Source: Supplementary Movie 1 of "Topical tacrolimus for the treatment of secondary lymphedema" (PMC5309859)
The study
The authors injure lymphatic vessels surgically in adult female C57BL/6J mice, apply tacrolimus (an anti-T-cell immunosuppressive drug) to the skin, and test what it does to swelling, inflammation, fibrosis and lymphatic function.

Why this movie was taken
It is part of the test of lymphatic function in the hindlimb after popliteal lymph node dissection (PLND: popliteal lymph nodes and fat pad removed). Two panels side by side, labelled: left, Control (petroleum jelly); right, Tacrolimus (0.1% ointment). Treatment was twice daily for 2 weeks, starting 2 weeks after surgery; imaging is 4 weeks after surgery. Near-infrared lymphangiography, greyscale: brightness reports indocyanine green (ICG), a fluorescent dye injected into the skin of the foot web space and taken up by lymphatics. Dye can lie in vessels or in the surrounding tissue. Time lapse played at 60x normal speed; frame interval, total duration and scale are not given, and no clock is printed.

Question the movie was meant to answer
How do dye distribution and collecting vessel contractions over time compare between control and tacrolimus-treated hindlimbs after PLND?

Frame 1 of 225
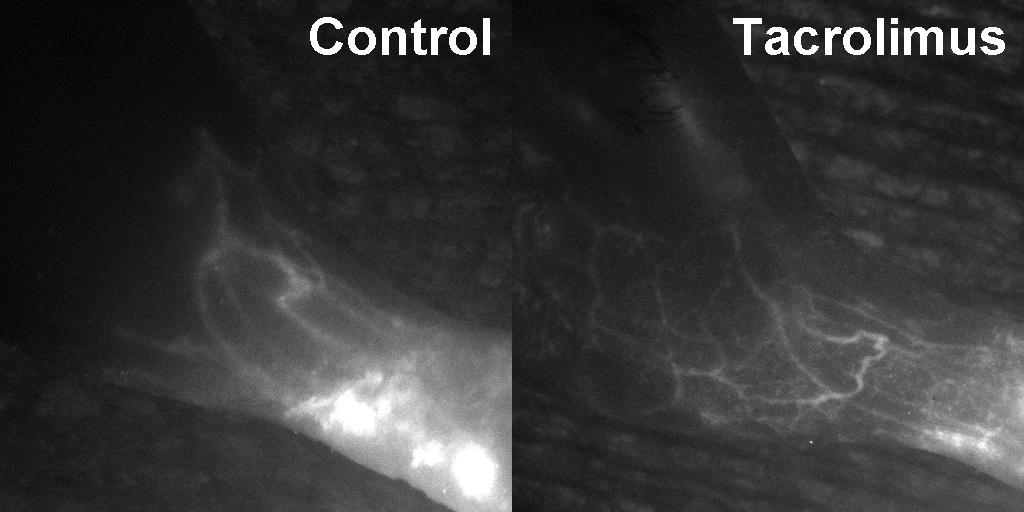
Two mouse hindlimbs are draining ICG from the foot web space toward the body four weeks after their popliteal nodes and fat pad were removed. Normally, tissue fluid enters blind-ended initial lymphatics through loose endothelial junctions, then passes into collecting vessels, whose smooth muscle contracts rhythmically and whose valves keep each pulse moving proximally to the node. PLND breaks that route, so lymph must find collaterals. In other work on this kind of injury, CD4+ T cells and the inflammation and fibrosis they drive weaken pumping and hinder collateral growth; tacrolimus blocks calcineurin and so T-cell activation. The movie asks whether treated collectors carry and pump dye better.

Dye has already entered vessels in both limbs. In the control, much of it lies in broad, saturated patches and haze toward the foot, with a few blurred vessels leading proximally, which suggests pooling or leakage into tissue, probably dermal backflow, although the injection depot may contribute. The tacrolimus limb holds less diffuse dye and fills a finer, branching network reaching further up the leg, fed by a tortuous bright vessel, probably a collateral bypassing the excised node. A single frame cannot show contraction; that needs brightness rising and falling along a vessel.

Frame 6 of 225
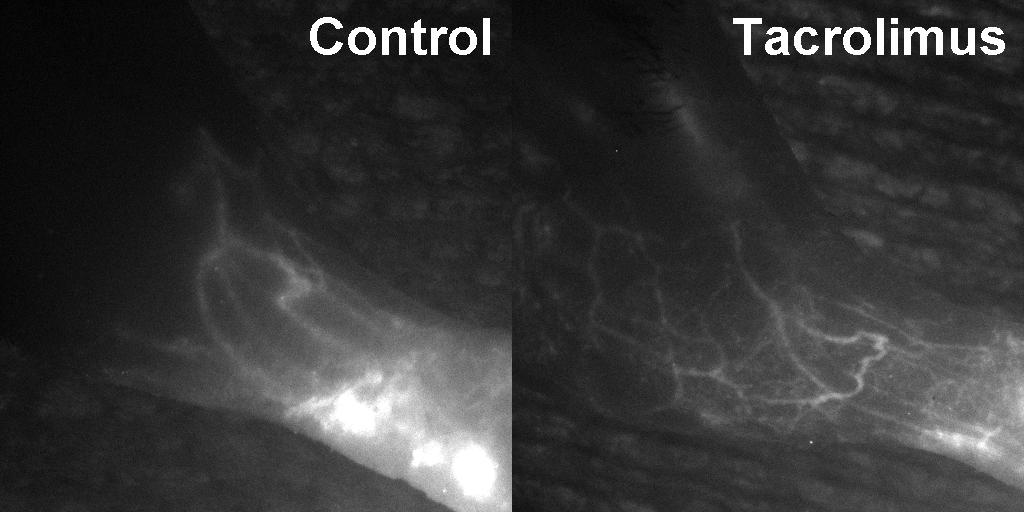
The tacrolimus limb gives a first hint of active pumping. The collector running obliquely up the leg from the tortuous vessel dims along its upper part, refills, dims again and ends brighter and more continuous than at the start. The tortuous vessel beside it stays nearly constant, so a change in illumination across the limb is unlikely. Smooth muscle in this collector is probably emptying and refilling successive segments, with valves favouring proximal flow, although limb movement or focus could contribute and these few frames cannot give a rate or direction. Some thin branches further up the leg also end slightly clearer, consistent with dye being passed onward.

In the control limb the curved collector on the side away from the kinked vessel is slowly filling, gaining a little dye over the interval, while the saturated pools near the foot hardly change and do not clear. None of the control vessels empties and refills. This fits weak or infrequent pumping with passive filling, but haze from dye in the surrounding tissue could mask small contractions, so the interval is too short to call these vessels inactive.

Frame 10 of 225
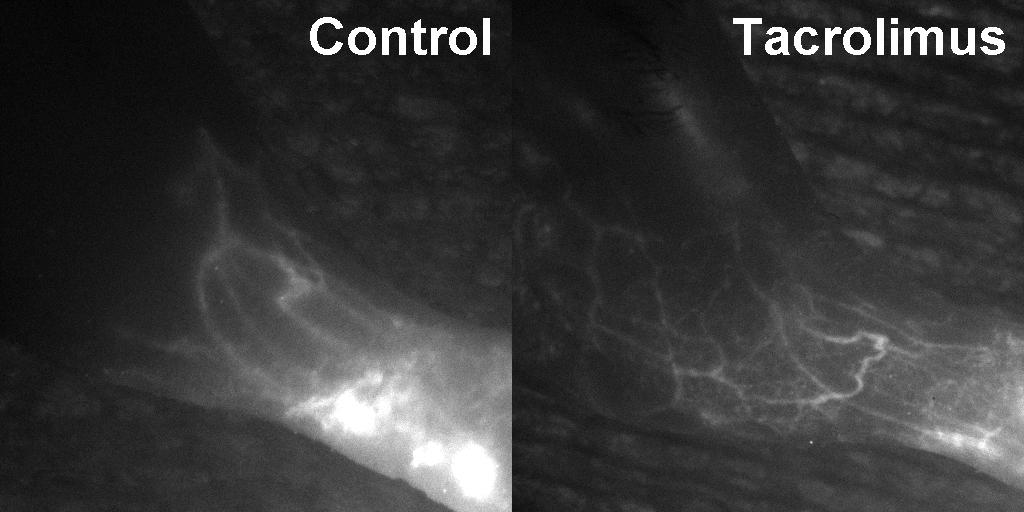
The tacrolimus limb's oblique collector empties and refills again, which strengthens the case for rhythmic pumping. Its upper part loses dye within one frame, regains it over the next two, then empties again, leaving only a faint trace. The neighbouring tortuous vessel stays bright and sharp throughout, so limb movement or a focus shift is now less likely. Smooth muscle probably squeezes the segment narrow and expels its dye, then relaxes so that lymph refills it from below. With so few frames per cycle, neither the true rate nor the direction can be read. The brighter state in my last note was therefore probably a filling phase, not lasting gain.

A short side branch near the tortuous vessel's upper end brightens for about two frames and then fades back, so dye enters this small path only briefly.

The control limb's curved collector keeps filling, gaining about a third in dye signal, and the saturated area near the foot spreads by about a tenth. No control vessel empties and refills, so its dye is arriving without a visible beat, although haze could still hide weak contractions.

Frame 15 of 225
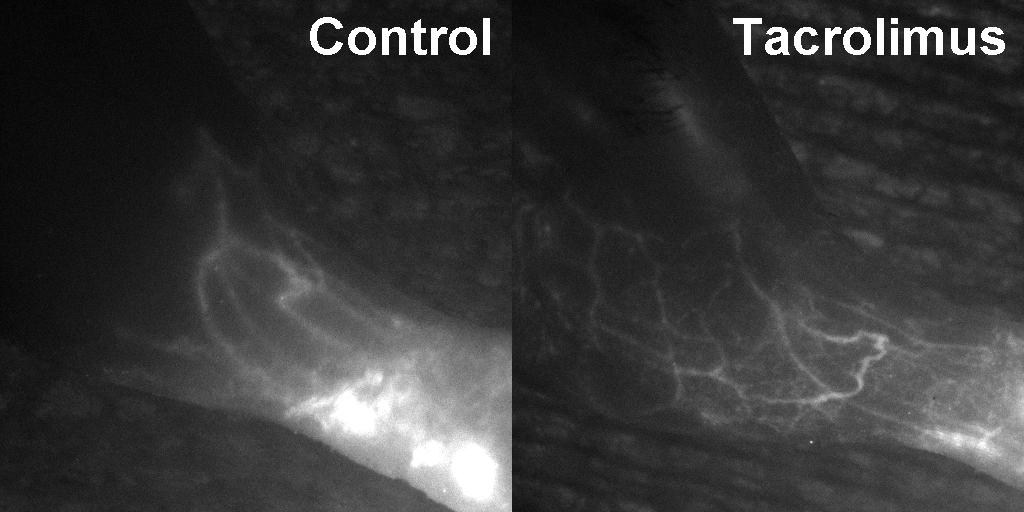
The tacrolimus limb's oblique collector goes through another full emptying and refilling, so its pumping looks repetitive rather than a one-off. The faint upper part is full again one frame after the last note and stays nearly full for a second frame. It then loses about half its dye within one frame, along most of its length, and refills in the next. By the end its far, proximal end is thinning again while the middle stretch still holds dye. The limb shifts very slightly at the moment of emptying, but the loss is far larger than any dimming of the vessels beside it, so contraction remains the better explanation. Both emptying and refilling can finish within one frame, and a cycle of about three frames is too coarsely sampled to give a true rate. The far end thinning first does not prove backward flow: in other collectors contraction waves can travel either way (PMC12148206), while valves keep lymph moving proximally. The tortuous collateral stays bright, perhaps acting mainly as a conduit.

The control limb's curved collector and distal pools each gain a little more dye, and none of its vessels empties, consistent with inflow and no visible beat, though haze obscures small ones.

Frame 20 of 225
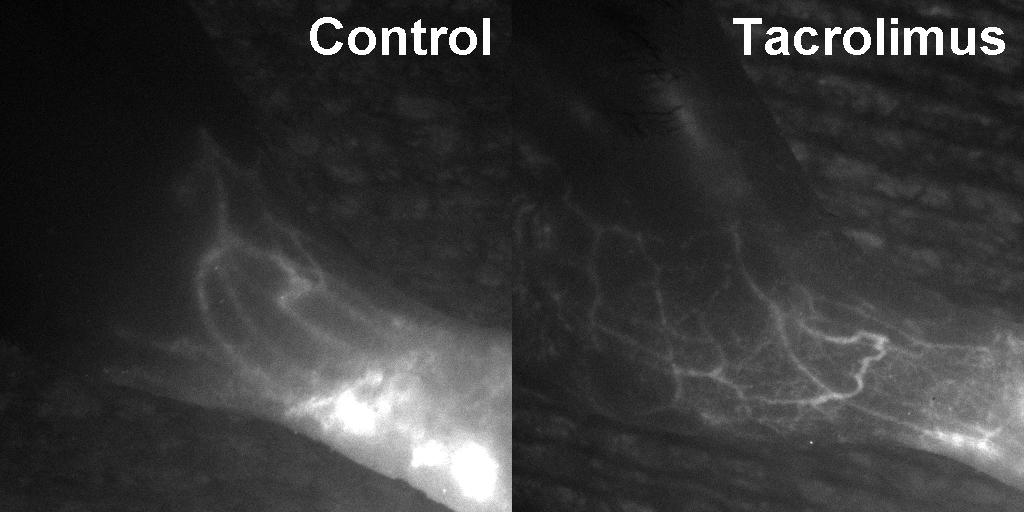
The oblique collector of the tacrolimus limb keeps pumping, with two quick dips in this interval. Its upper part fades within one frame, refills in the next, fades again, then refills and holds dye through the last two frames. Each dip leaves a faint line, and the lower stretch near the tortuous collateral keeps more dye, so the smooth muscle is probably ejecting only part of the contents or is being sampled mid-contraction. The collateral stays bright, which again argues for a local change in vessel filling.

The uneven spacing of the dips could reflect irregular pacing, or simply frames too sparse to follow each beat.

The control limb's curved collector has stopped gaining dye and now holds a plateau, nearly twice its starting signal, and the distal pools pause in their spread. No control vessel shows a matching cycle, though haze still limits detection of weak contractions. Neither network visibly extends.

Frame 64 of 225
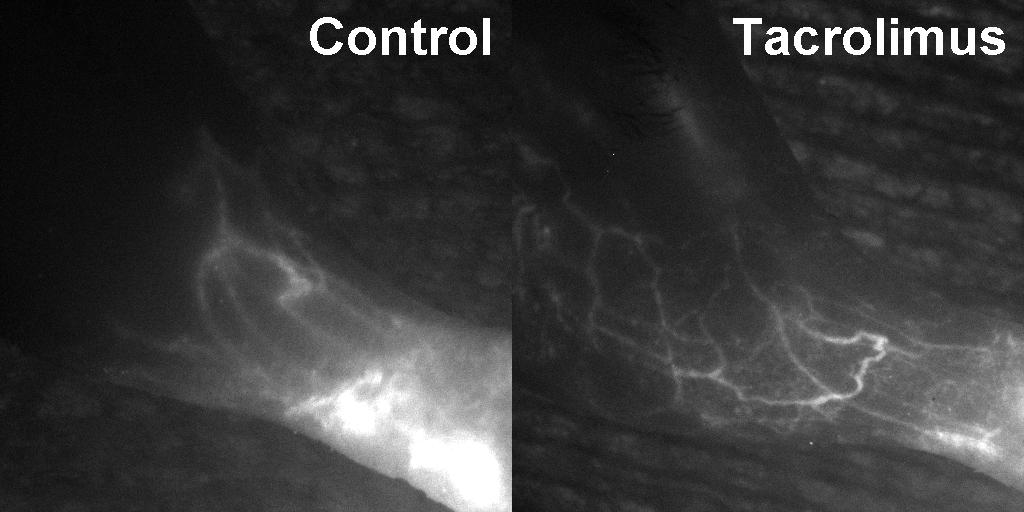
The control limb pumps too, but rarely. The kinked collector's continuation toward the foot empties three times (near frames 36, 48 and 63), losing about three-quarters of its dye signal within one or two frames and refilling over three or four; frame 64 catches the last refill. The thin vessel between it and the curved collector empties once, just before the first. Neighbouring vessels hold their dye, so muscle contraction explains this better than movement or focus. These beats come 12 to 15 frames apart, while the tacrolimus limb's oblique collector dips about every 2.6 frames, close to the sampling limit.

The beats do not relieve the foot: the two pools nearest it merge around frame 27 and the saturated area grows by about 40%, so inflow probably exceeds clearance, through tissue spread or dilated dermal lymphatics, though the injection depot may feed it. More slowly, the kinked collector's proximal limb brightens as the curved vessel dims, suggesting lymph is redistributed between routes.

In the tacrolimus limb, the thin proximal branches and the tortuous collateral gain dye steadily without comparable distal pooling, consistent with continued onward transport.

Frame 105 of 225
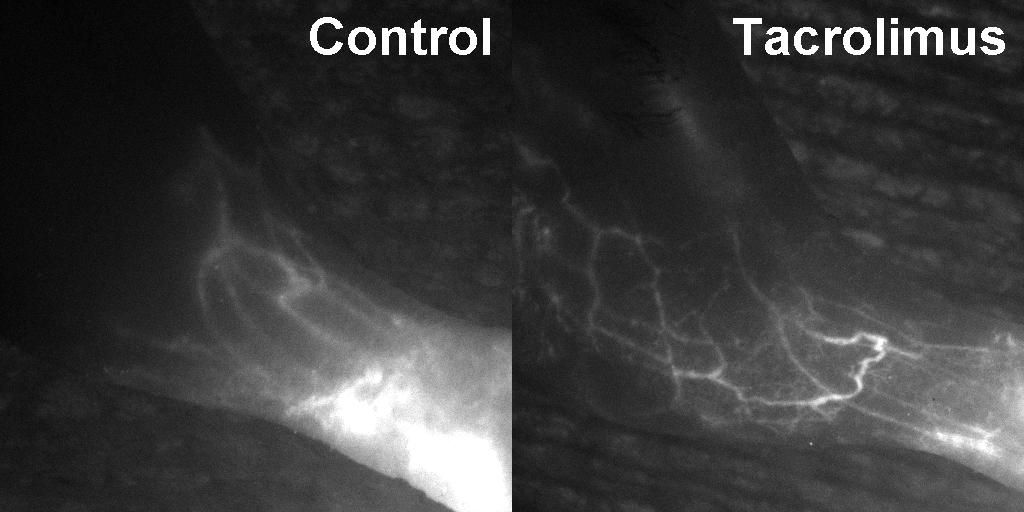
The control limb's kinked collector contracts only once more here. Its continuation finishes refilling by about frame 67, holds, empties again near frame 86, 23 frames after the previous beat, and is full again about three frames later. In these beats the stretch just past the kink recovers first, which hints at refilling from the kink past a leaky valve, although haze near the foot makes the distal stretch harder to read and a bolus from the foot is not excluded. No bolus appears beyond the kink, so where the ejected dye goes is not visible. The kink and its proximal limb dim gradually over many frames, not with each beat. The saturated area grows by about another 40%, so these sparse beats do not relieve it.

The tacrolimus limb opens another route: the fine vessel parallel to the tortuous collateral fills abruptly on its foot side at about frame 83, and dye advances proximally along it over roughly the next ten frames. The oblique collector keeps cycling about every 2.6 frames, and the branching network and collateral continue to brighten, so delivery proximally persists.

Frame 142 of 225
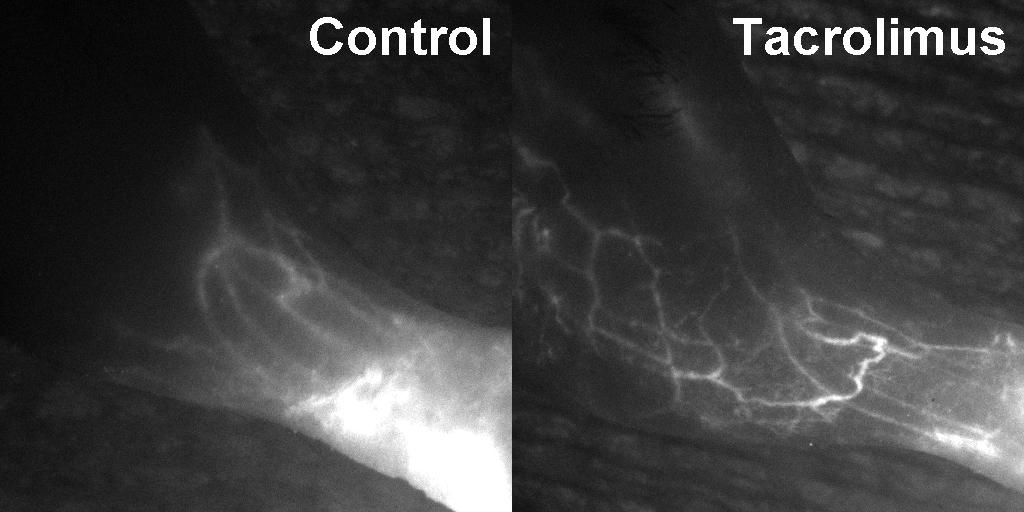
The tacrolimus limb shows pumping in a second segment: the short spur joining the tortuous collateral on its foot side fills and empties in opposition to the oblique collector. On most beats the spur brightens in the frame when that collector's upper part is dim and fades when it refills, with both alternating almost frame by frame. Local vessel filling explains this better than movement or focus, because the limb is still. Neighbouring segments may be paced out of step, or each contraction may push lymph from one connected segment into the other; frames this sparse cannot separate these.

Dye fills the fine parallel vessel further, so parallel routes share the load. The skin nearest the foot is hazier too, so the contrast in distal pooling is one of degree: dye also gathers in this limb, by leakage or dermal filling.

The control limb's saturated area grows by about a fifth and none of its collectors empties. Its curved and middle vessels slowly regain dye, which fits filling without ejection; a beat as deep as the earlier ones would have been visible, though haze may conceal weak ones.

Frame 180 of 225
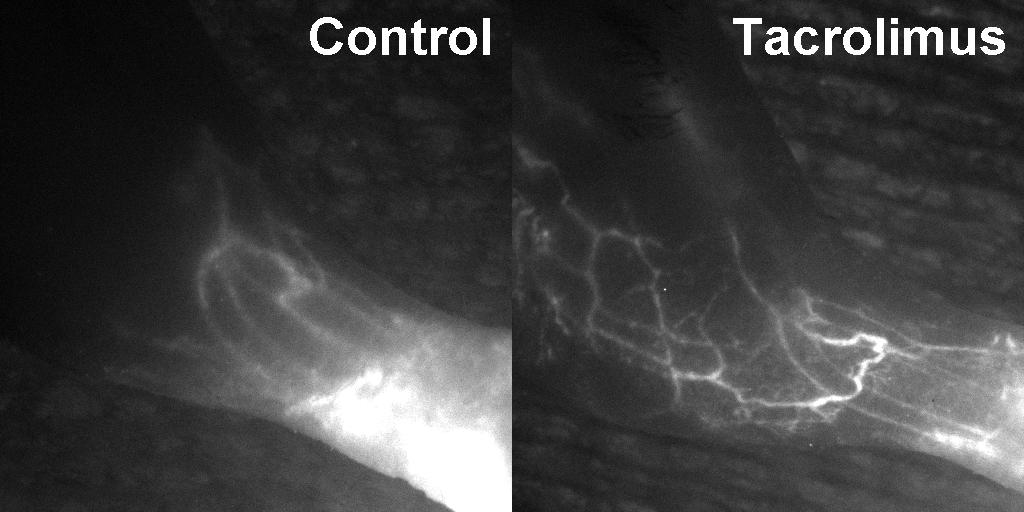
The tacrolimus limb is still pumping, and a third path now takes a clear part. The short side branch at the tortuous collateral's upper end carries much more dye than before, and its signal swings by about a quarter from frame to frame. It is often full when the oblique collector's upper part is empty and dim when that collector refills, though the match is looser than a strict alternation. This could reflect separate pacing of neighbouring segments, or lymph shifting between connected paths; sampling is too sparse to tell, and with about 13 dips here each state lasts only one or two frames. When the branch is full, a faint continuation runs proximally from it. The collateral and the proximal network are brighter still, suggesting that supply keeps up with onward transport, although the collateral is now so bright that small pulses in it would be hidden.

The control limb keeps accumulating dye: its saturated distal area grows by about a sixth, and its curved, middle and kinked collectors all brighten slowly without emptying. That fits inflow outrunning clearance and absent strong beats, although saturation and haze could hide weak ones.

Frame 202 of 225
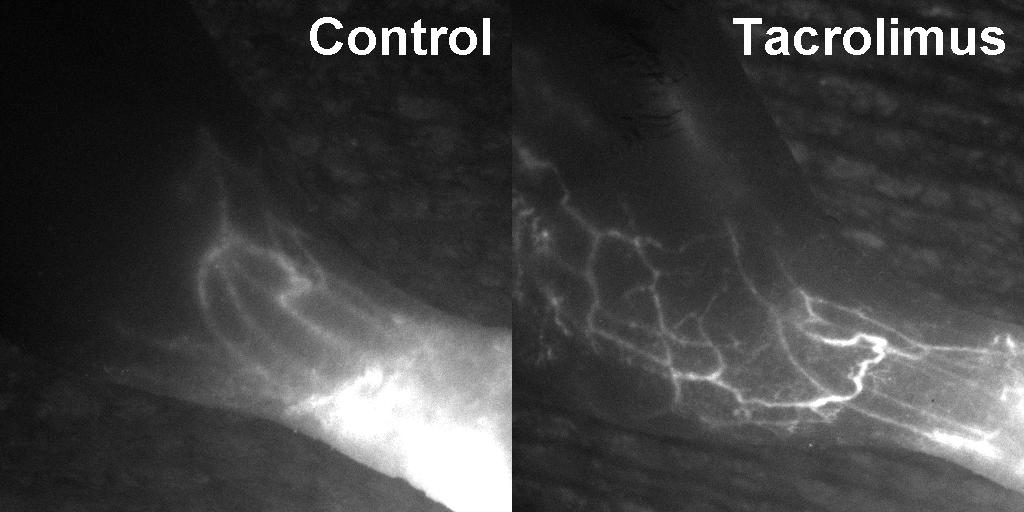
The tacrolimus limb keeps pumping while a parallel path stays in use. The fine parallel vessel joins the short side branch in a nearly continuous line, a little brighter than before, with a faint continuation running proximally when the branch is full. Lymph from the foot can therefore probably reach the branch without passing through the tortuous collateral. The branch itself fades and fills repeatedly, so its present fullness is one phase.

The oblique collector dips about seven times and happens to be empty at the end, when the side branch and foot-side spur are full. The spur opposes it strongly in this interval, the side branch only loosely, which again fits either separately paced segments or lymph passing between them. The collateral and proximal network stay filled, so transport has not visibly failed.

The control limb's saturated area grows by nearly another tenth, and its kinked and curved collectors brighten slightly without any emptying. This again fits poor clearance and no strong beats, with saturation and haze limiting the comparison.

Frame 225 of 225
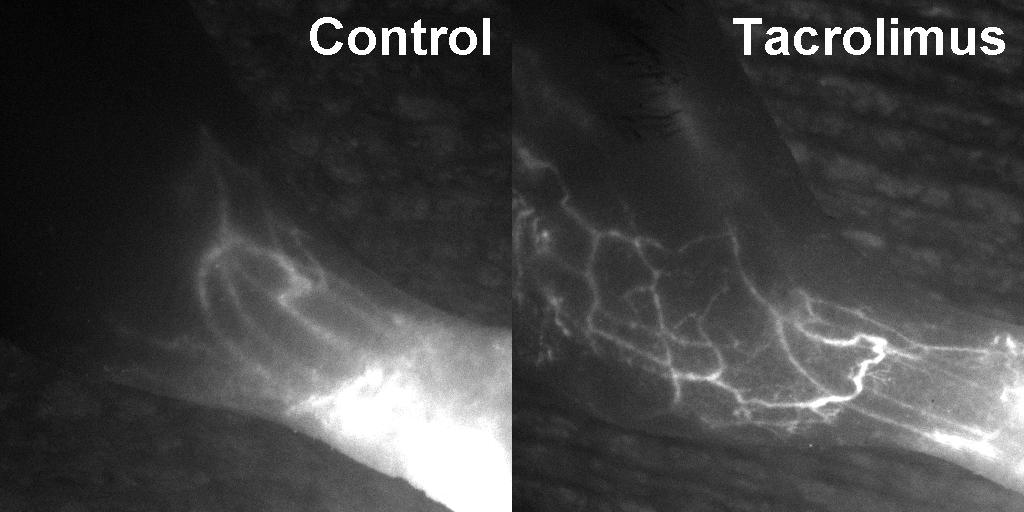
The tacrolimus limb keeps pumping to the end of the movie. The oblique collector dips about eight more times, still every two to three frames and as deeply as before, and ends partly filled. The short side branch tends to be dim when that collector is full and bright when it is empty. This repeated opposition suggests that the two segments exchange lymph or are paced out of step, though sampling cannot separate these. The fine parallel vessel flickers but keeps its dye on average, so this route stays recruited. The tortuous collateral stays full.

The control limb's distal saturated area grows by nearly a tenth more, to about four times its size at the start, and its collectors stay filled without emptying; the last strong control beat was near frame 86. Across the movie, treated vessels carry dye through a wide proximal network with frequent local contractions, while control dye gathers distally and its kinked collector beats only four times. This fits better collateral drainage and pumping under tacrolimus, but it is one limb per group, and haze could conceal weak control beats.

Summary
Collecting lymphatics move tissue fluid by smooth-muscle contraction, with valves favouring proximal flow; removing the popliteal nodes forces lymph onto collaterals. Times are frame numbers, because the real interval is unknown.

In the tacrolimus limb, dye already occupied a tortuous collateral and fine branching network at frame 1. The oblique collector's upper part emptied and refilled about every 2.6 frames throughout, with no sign of slowing, probably by contraction. The collateral more than doubled in dye signal before nearing saturation, and the proximal network brightened three- to fivefold. A parallel vessel filled abruptly from the foot side near frame 83 and stayed in use. The distal skin also became hazier.

In the control limb, the two pools nearest the foot merged near frame 27, and the saturated area grew about fourfold by 225. Its kinked collector did contract: the continuation toward the foot emptied almost completely near frames 36, 48, 63 and 86, refilling over three or four frames, and a neighbouring thin vessel emptied once near 34. No further strong beat followed. The curved vessel filled, dimmed and refilled slowly. Inflow near the foot probably exceeds clearance, through leakage, dermal backflow or spread from the depot.

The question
Largely answered for these two limbs. Dye distribution differs clearly: control dye accumulates distally as a growing saturated area, while treated vessels fill a widening proximal network with less pooling. Contractions differ too: the treated oblique collector cycles about every 2.6 frames, whereas the control kinked collector beats four times in 225 frames, 12, 15 and 23 frames apart. Because a treated cycle spans so few frames, its true rate could be higher. This fits better pumping and collateral drainage with tacrolimus, and in obese mice topical tacrolimus also raised contraction frequency (PMC4726274). However, haze could hide weak control beats, and one limb per group cannot establish a treatment effect or show which drug action caused it. In the study's movie without node dissection, control collectors run straight and empty abruptly every few frames, refilling more slowly, so the looping routes and rare beats here probably follow injury.

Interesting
First, the treated limb's foot-side spur fills when the oblique collector empties through most of the movie (correlation about -0.5), and the short side branch does so more loosely (about -0.3). This could mean separate pacemaking or lymph shifting between connected vessels. I am confident of the opposition, unsure of the cause. Faster imaging with paired vessel traces, plus smooth-muscle calcium imaging, would test it.

Second, the proximal treated vessels form a looping mesh with convoluted ends, clearest at frames 180 and 225. They may be remodelled collaterals or pre-existing dermal lymphatics recruited by backflow; I am sure of the pattern, not its origin. Before-and-after imaging of the same limb, with LYVE-1, podoplanin and smooth-muscle actin staining, could distinguish them.

Third, the control beats are deep but become sparser and then stop, while the vessel stays full. The pump may be failing against high outflow resistance, or inflammatory nitric oxide may suppress its pacing: after the same surgery, mice lacking iNOS pumped 1.8 times as often (PMC5958132). The stretch just past the kink refills first, which hints at backflow through a leaky valve; confidence in that is low. Longer recordings with an iNOS inhibitor, bolus tracking and valve histology would test both.

